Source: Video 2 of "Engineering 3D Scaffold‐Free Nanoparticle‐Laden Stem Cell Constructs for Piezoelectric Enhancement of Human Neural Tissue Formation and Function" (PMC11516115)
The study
The authors culture human neural stem cells as self-organizing 3D spheroids together with barium titanate nanoparticles (about 200 nm each, also present as small aggregates). These particles generate local electric fields when exposed to ultrasound. The study tests what this wireless stimulation does to neural tissue.

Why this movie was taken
It is part of the live-cell description of spheroids growing on a nanoparticle-coated culture well. Nanoparticles are coated with FITC-labelled poly-L-lysine (green). Cell membranes, including intracellular membranes, liposomes and lipoproteins, are labelled with Vybrant CM-DiI (red). Fluorescence appears overlaid on a grey transmitted-light image. Single panel, confocal time lapse, 60 frames. Several spheroids are in view, with green particles on the surrounding surface. A related still series in the paper was taken after 4 days of incubation; whether this applies here is not stated. Frame interval and total duration are not given and no clock is printed. Scale bar 50 µm.

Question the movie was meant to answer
How do the spheroids and their cells behave over time in relation to the nanoparticles around them?

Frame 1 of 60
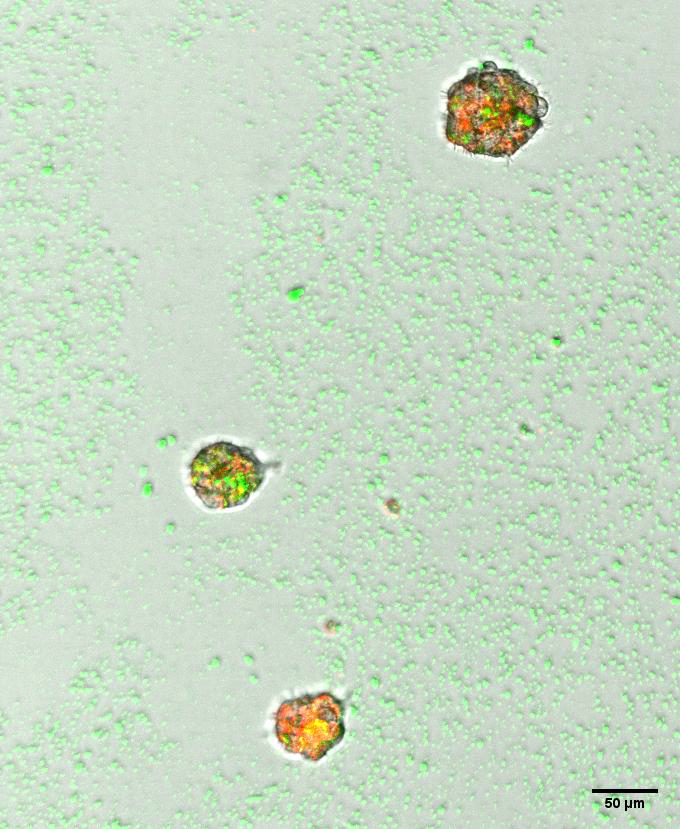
Human neural stem cells stick to one another through adhesion molecules such as N-cadherin, and their contractile actin cortices pull the group into a compact spheroid. Cells at the rim can still extend actin-driven filopodia, grip the substrate through integrins and pull. Here the substrate carries barium titanate particles coated with FITC-poly-L-lysine, a polycation that sticks to negatively charged cell surfaces, so cells may bind, drag or engulf them. The movie asks whether the spheroids move over this coating and collect it; nothing indicates ultrasound is being applied.

Three spheroids, about 50–75 µm across, are already compact and separate. Fine spikes, probably filopodia or retraction fibres, fringe the largest, which also carries rounded bulges that could be blebs or loosely held cells. The middle one extends a thicker process toward particle-rich ground. All three already hold concentrated FITC signal among DiI-labelled membranes, overlapping most in the two smaller ones, so particles have associated with the cells; this view cannot separate internalized particles from surface-bound ones.

Particle-poor ground surrounds the largest spheroid and forms a broad lane leading to the middle one. Earlier migration and gathering could have cleared it, but uneven coating would look the same; clearing during the movie would decide.

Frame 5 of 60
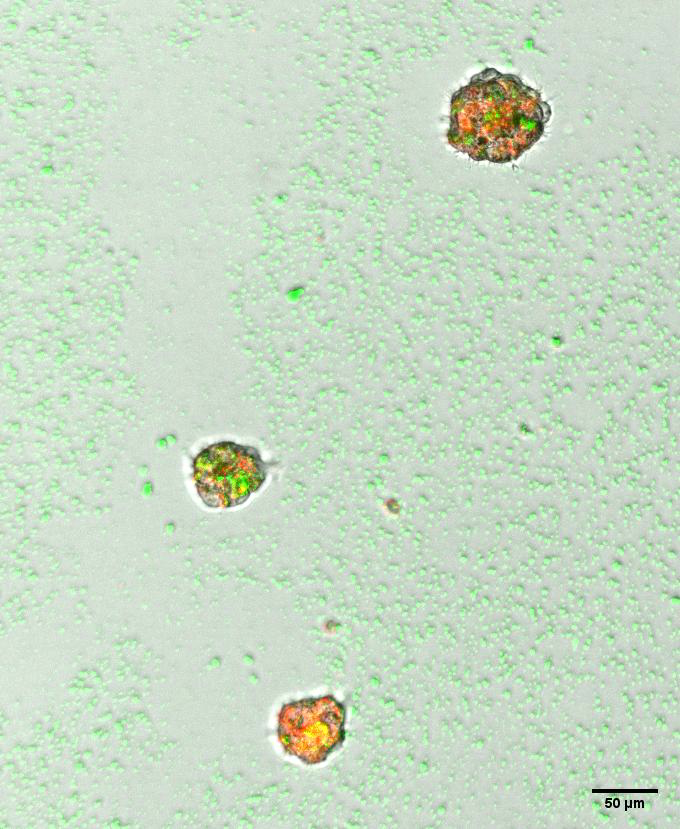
The spheroids are creeping while their cells rearrange inside them. The surrounding particles stay in place, so the few-micrometre shifts are real movement rather than stage drift. The largest spheroid edges about 5 µm toward the particle-rich ground below its bare zone, still fringed with fine spikes. Its side bulge stays rounded and equally prominent throughout, so it rides along with the body without being shed or drawn in. A loosely held rim cell fits that persistence better than a short-lived bleb, but without a frame interval a slow bleb remains possible.

The middle spheroid moves slightly toward its process, which becomes shorter and thinner. Probably the process is anchored through integrins and actomyosin contraction draws the body along it, though simple retraction would look similar.

FITC and DiI patches change shape and neighbours within all three, so particle-bearing cells or vesicles are being repositioned, or are moving through the optical section. No spheroid has visibly picked up new particles and the bare ground has not widened, so its origin remains open.

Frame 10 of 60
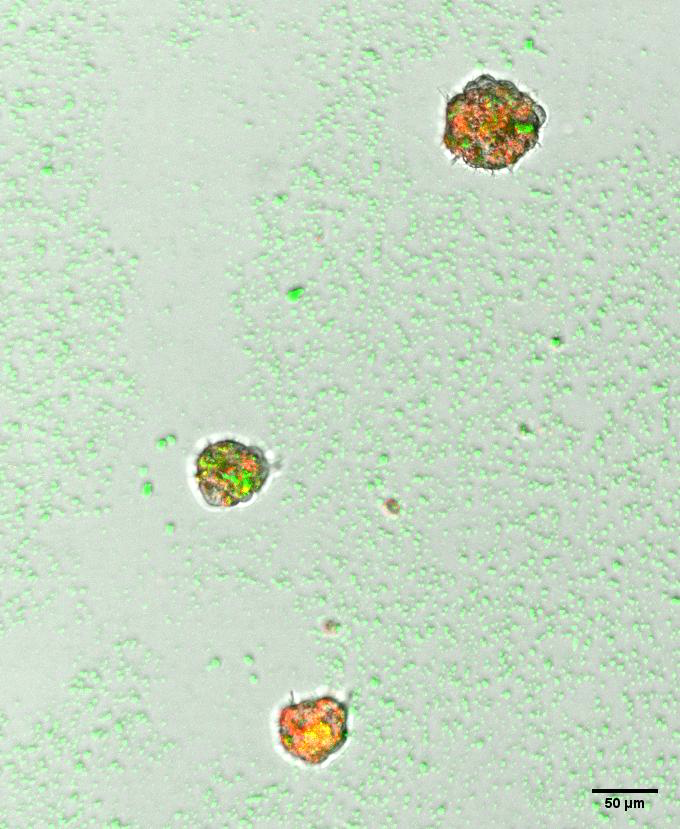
The spheroids keep creeping as cohesive units and carry their particle load with them. The largest has moved about 5 µm further toward the particle-rich ground while slipping about 3 µm sideways, and its brightest FITC cluster kept its place on the flank, so that cargo is firmly held, whether inside cells or on their surface. Its fine spikes repeatedly change position and length, now standing out along the advancing edge. This turnover suggests probing filopodia, although retraction fibres may be mixed in. The flank bulge stays rounded and nearly as prominent as before, which again fits a persistent rim cell better than a bleb that swells and collapses.

The middle spheroid shifts a few micrometres toward its process, which persists rather than vanishing, mildly favouring traction over simple retraction. The smallest puts out a thin spike on the side facing the middle one.

The largest spheroid is still crossing bare ground, and nearby particles remain in place, so this movement has yet to produce visible collection.

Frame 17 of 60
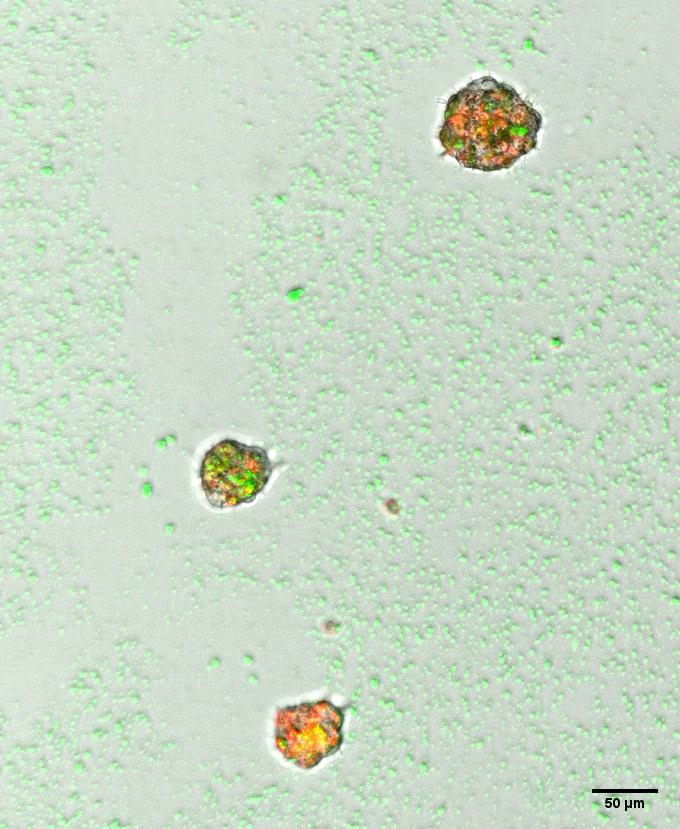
The spheroids keep moving as cohesive units, but not along fixed paths. The largest has nearly stopped advancing toward the particles ahead and instead slipped about 2–3 µm sideways, its bright FITC cluster travelling with it. Fine spikes shortened along its former front and now stand out more on the side it moved toward. This suggests that traction shifts as rim filopodia make and lose contacts, and argues against a steady pull toward particles.

The middle spheroid again moves a few micrometres toward its process, which has lengthened and sharpened. Renewed protrusion with forward movement further weakens simple retraction and fits actin-driven extension coupled to actomyosin pulling.

The smallest has lost its thin spike and become more angular. It shifts about 4 µm away from the projection that persists at one corner, so that projection is probably a tether still attached there. The tether's tip now lies against a bright FITC aggregate about 5 µm across, which bound polycation could hold to the cell membrane.

That aggregate and the other particles beside all three remain in place, and the bare ground is unchanged; creeping has still not produced visible collection.

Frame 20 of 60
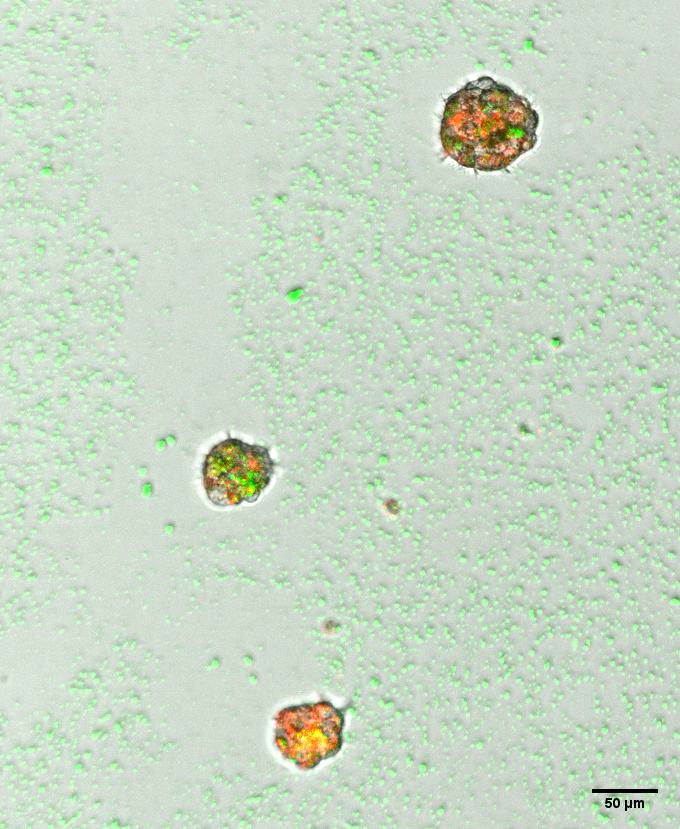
The middle spheroid is resetting its contacts with the substrate. Its long process shortens to a stub while the body advances only about 1 µm, so the tip has pulled back toward the body. That fits loss of tip adhesion followed by actomyosin-driven retraction, and it means the process was not a lasting anchor. At the same time a thin new spike stands up on an adjacent side and short ones fringe the opposite flank, probably filopodia from other rim cells. Several cells seem to be probing independently, which would help explain the wandering path. A clear, rounded bulge also stands out on its lower rim, either a bleb or a loosening cell.

The largest spheroid creeps only about 1 µm further sideways as its long-lived flank bulge subsides. Its spikes turn over again, leaving a few stouter ones facing the particle field. The bright FITC cluster stays on its flank.

The smallest keeps its corner tether in contact with the FITC aggregate and shows a short new spike nearby. The aggregate has not moved, and surrounding particles and bare ground remain unchanged, so this probing has not produced visible collection.

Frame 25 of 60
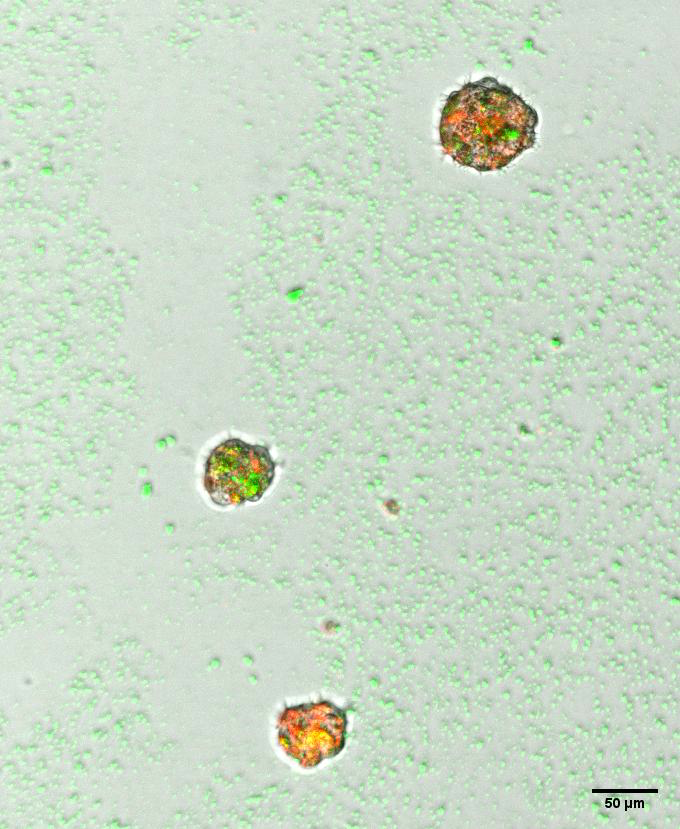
The smallest spheroid is being drawn toward its corner tether, and the FITC aggregate at the tether's tip is beginning to yield. The body moves about 3 µm that way while the free part of the tether shortens, and the aggregate, fixed until now, slips about 1–2 µm toward the body. This fits a process gripping the particles under actomyosin tension, pulling body and cargo together as the aggregate's bond to the substrate starts to give. Short spikes persist on the neighbouring side, probably filopodia from other rim cells.

The largest spheroid stays almost in place and becomes rounder. Its few stout lower spikes give way to many short, fine ones around more of the rim, which suggests less polarized probing and so little net pull. Its bright FITC cluster shifts about 3 µm inward from the flank, more than the body moves, so its cargo is not rigidly fixed; cell rearrangement or slight rotation could explain this.

The middle spheroid barely advances as its upright spike and side stub shrink. Other surrounding particles stay in place, so any collection beginning here is local to one contact.

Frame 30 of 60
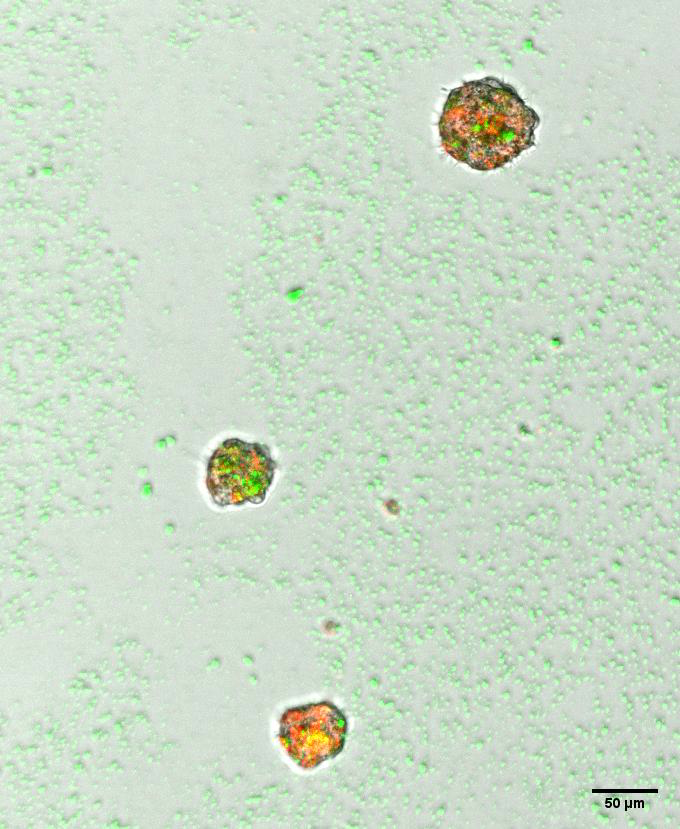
The smallest spheroid now captures particles from the substrate. Its corner tether collapses into the body and the FITC aggregate at its tip goes with it, leaving an empty site. The aggregate travels about 11 µm between frames 25 and 30, fastest at frames 26–28, and ends inside the rim while the body moves only about 1 µm. The retracting process has therefore probably hauled it in, rather than the body rolling over it. Polycation binding to the membrane and actomyosin-driven retraction would explain this; a membrane sheet lifting the aggregate could also help, as in macrophages, where filopodial pulling alone did not lift bound bacteria (PMC3791455). This view cannot yet tell engulfment from surface attachment. The spheroid's outline becomes smoother as its processes withdraw.

FITC patches become clearer near the centre of the largest, with no particle seen entering there, so cargo already aboard has probably moved or rotated into the optical section. Its flank bulge swells again and its spikes keep turning over.

The middle spheroid loses its upright spike and drifts about 1 µm, and the bulge on its lower rim stands out more sharply. Other surrounding particles remain undisturbed.

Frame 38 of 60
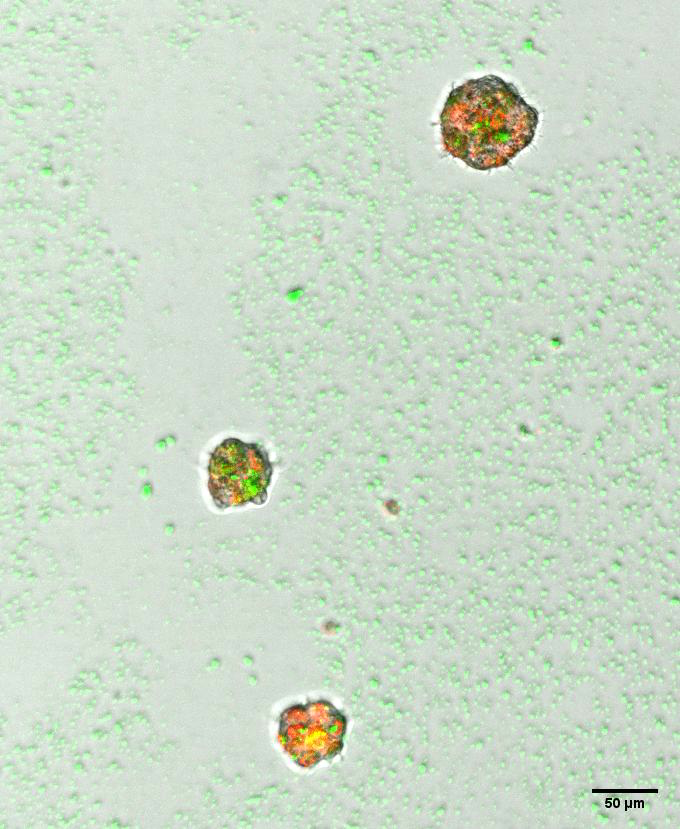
The smallest spheroid carries its captured aggregate deeper while its rim cells resume probing. The aggregate moves about another 7 µm from the rim toward the centre, although the body shifts only about 1 µm, and DiI signal closely adjoins it from about frames 33–34. That fits cells wrapping it in membrane and transporting it, or folding it between them; a single view cannot distinguish these. In other neural stem cells, uptake of poly-L-lysine-coated iron oxide nanoparticles was blocked by cytochalasin D and is therefore actin-dependent (PMC4979740). The spheroid regains short spikes and becomes more lobed, perhaps as individual cells round up.

The largest extends fewer but longer spikes, spaced around its rim and changing position and length, so the earlier withdrawal was a pause. These are probably filopodia pulling in opposing directions, which would leave little net force. Its flank bulge subsides again, and its main FITC cluster shifts about 5 µm inward relative to the body.

The middle spheroid puts out fine processes on opposite flanks and barely moves, consistent with balanced traction. The rounded bulge on its lower rim persists, so it may be a loosely held cell rather than a bleb. The wider particle field stays put.

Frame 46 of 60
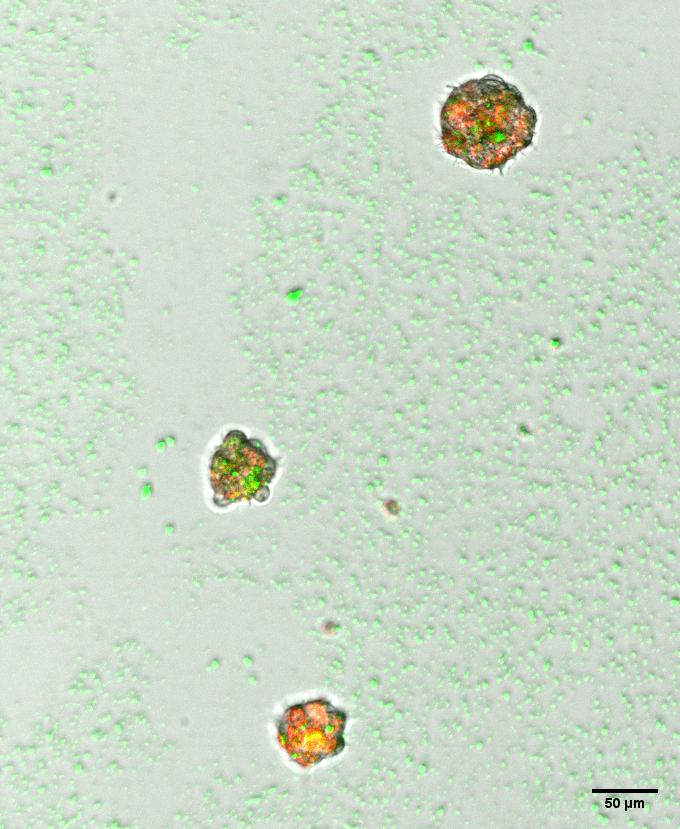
The middle spheroid is loosening at its rim: rounded units push out at its top and two lower corners, turning a compact body roughly triangular. The top bulge emerges early, stays and already carries FITC-bearing granules, which favours a particle-loaded rim cell rounding up with weakened neighbour adhesion. The two lower bulges become more sharply rounded, about 10 µm across, but show little DiI or FITC, so large organelle-poor blebs remain possible. None detaches. Beside the top bulge, a small FITC particle that lay just outside the rim appears within it at about frame 39 and then sits in a thin, clear dome, probably a second, smaller capture. Opposing fine processes shorten and the body shifts about 3 µm, partly through shape change.

The largest spheroid barely moves but grows bristlier along its lower rim, while thin curved outlines arch over its top, perhaps bent filopodia or membrane folds. Its FITC cluster moves about 2–3 µm further inward, continuing the internal rearrangement or rotation.

The smallest stays put, its lobes still reshaping and its captured aggregate about 3 µm closer to the centre. Most surrounding particles remain undisturbed.

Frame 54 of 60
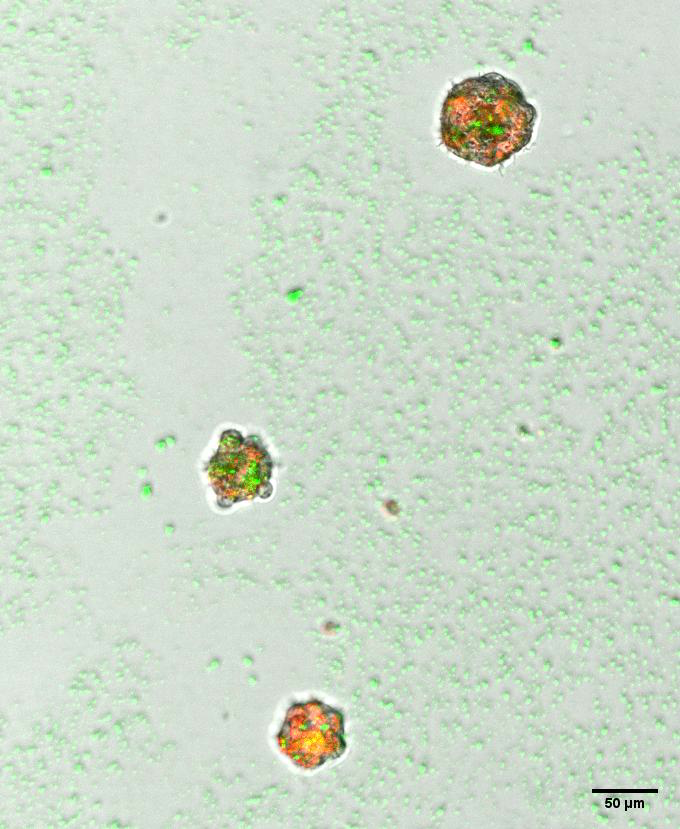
The middle spheroid keeps its loosened rim without shedding anything. Its top bulge becomes rounder and more sharply set off and retains its FITC-bearing granules, which still favours a particle-loaded rim cell with weakened neighbour adhesion. The two lower bulges persist but still show little label, so they remain ambiguous. The clear dome beside the top bulge keeps its small FITC particle. Short fine processes return on both flanks while the body moves only about 1 µm, so its rim cells are probably probing again with balanced traction.

The largest spheroid loses much of its lower fringe and backs about 2–3 µm away from the particle field ahead, consistent with weaker grip on that side. On its opposite side, one substrate particle slides a few micrometres along the rim without being taken in, perhaps tugged by a fine process. Its main FITC cluster moves about 3 µm toward the centre relative to the body, and smaller patches become clearer beside it; rearranging cells, rotation or movement through the optical section would all fit.

The smallest stays lobed and nearly in place while its captured aggregate moves another 3 µm inward. The rest of the particle field and the bare ground remain unchanged.

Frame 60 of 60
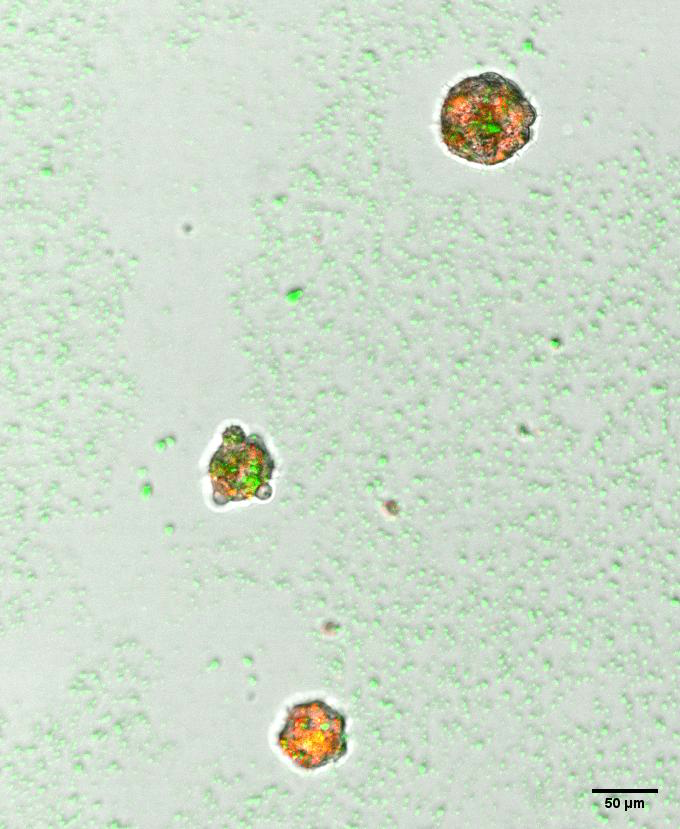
The middle spheroid's rim cells are separating further without letting go. Its top bulge pushes a few micrometres outward onto a narrower neck and keeps its FITC-bearing, granular content, which strengthens the reading of a rounded cell held by a shrinking adhesive contact. The two lower bulges stay clear and poorly labelled, the left one standing out more, so they could still be large blebs.

The largest spheroid withdraws most of its remaining spikes and ends smoother, probably another pause in filopodial probing like the earlier one, with its flank bulge still raised. Its main FITC cluster moves about another 3 µm inward and ends near the centre, while the body hardly shifts. In the smallest, which stays lobed and nearly in place, the captured aggregate stops about 10 µm from the centre.

Across the movie, the spheroids creep, probe and remodel while carrying particles they already held, and the smallest adds one large aggregate drawn in along a retracting process. Collection is therefore real but sparse and contact-dependent: nearly all surrounding particles stay put and the bare ground does not visibly widen. Similar captures could have cleared it earlier, but uneven coating remains possible.

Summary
Human neural stem cells hold together by cell–cell adhesion and cortical tension, while rim cells extend fine processes that grip and release the substrate. With no frame interval given, times are frame numbers. All three compact spheroids already carried FITC-labelled particles at frame 1. Until about frame 17 they crept as units: the largest ended about 11 µm from its start, the middle about 8 µm, toward its process, and the smallest about 5 µm. Spikes, probably filopodia with some retraction fibres, kept turning over. The middle spheroid's long process had shortened to a stub by frame 20, and its slower drift continued.

The smallest spheroid's corner process touched an FITC aggregate about 5 µm across by frame 17. As the process shortened, the aggregate left its site (frames 23–26), crossed the rim at 27–28 and was carried inward, ending about 24 µm from its site. From frame 25 the smallest body hardly moved, while the largest backed about 5 µm away from the particle field it had approached. By frame 46 the middle spheroid had three rounded rim units, which persisted to frame 60 without detaching.

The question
The spheroids creep, probe and rearrange while carrying associated particles, and one visibly collects new ones. In frames 17–30 a process contacts, retracts and delivers an aggregate into the smallest spheroid; by frames 33–34 DiI signal adjoins it, and it moves toward the centre until about frame 54. This supports active uptake through direct contact. A small particle probably entered the middle spheroid's rim at about frame 39. Otherwise nearly all surrounding particles stay in place and the bare ground does not visibly widen, so collection is sparse. Sustained attraction is not supported, since the largest spheroid's approach to particle-rich ground stopped by about frame 17 and partly reversed. Spheroid fusion is not seen. A single view cannot separate engulfment by a cell from trapping between cells, and particles present at frame 1 were acquired at an unknown time. Without a particle-free control, the creeping and rim changes cannot be attributed to the particles.

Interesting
1. The aggregate is pulled about 11 µm between frames 25 and 30 while the receiving body moves about 1 µm, so process retraction probably does the hauling. The capture is clear; its mechanism is inferred. Poly-L-lysine-coated iron oxide nanoparticles enter other neural stem cells by an actin-dependent route (PMC4979740). Image F-actin and membrane in 3D, with and without cytochalasin D or myosin inhibition.

2. The largest spheroid's main FITC cluster shifts roughly 20 µm relative to the body, from flank to near centre (frames 1–60), mostly after its early advance ends. Cells may be sorting or the spheroid rotating. The shift is clear; its cause is uncertain. Track nuclei and particles in 3D.

3. The middle spheroid's top unit, already FITC-bearing by frame 46, narrows at its neck by frame 60, while the lower two stay poorly labelled. The top is probably a loosening cell; the others could be cells or large blebs, and stress or death is possible. Confidence is moderate for the top, low for the others. Test with nuclear, N-cadherin and caspase/viability markers.

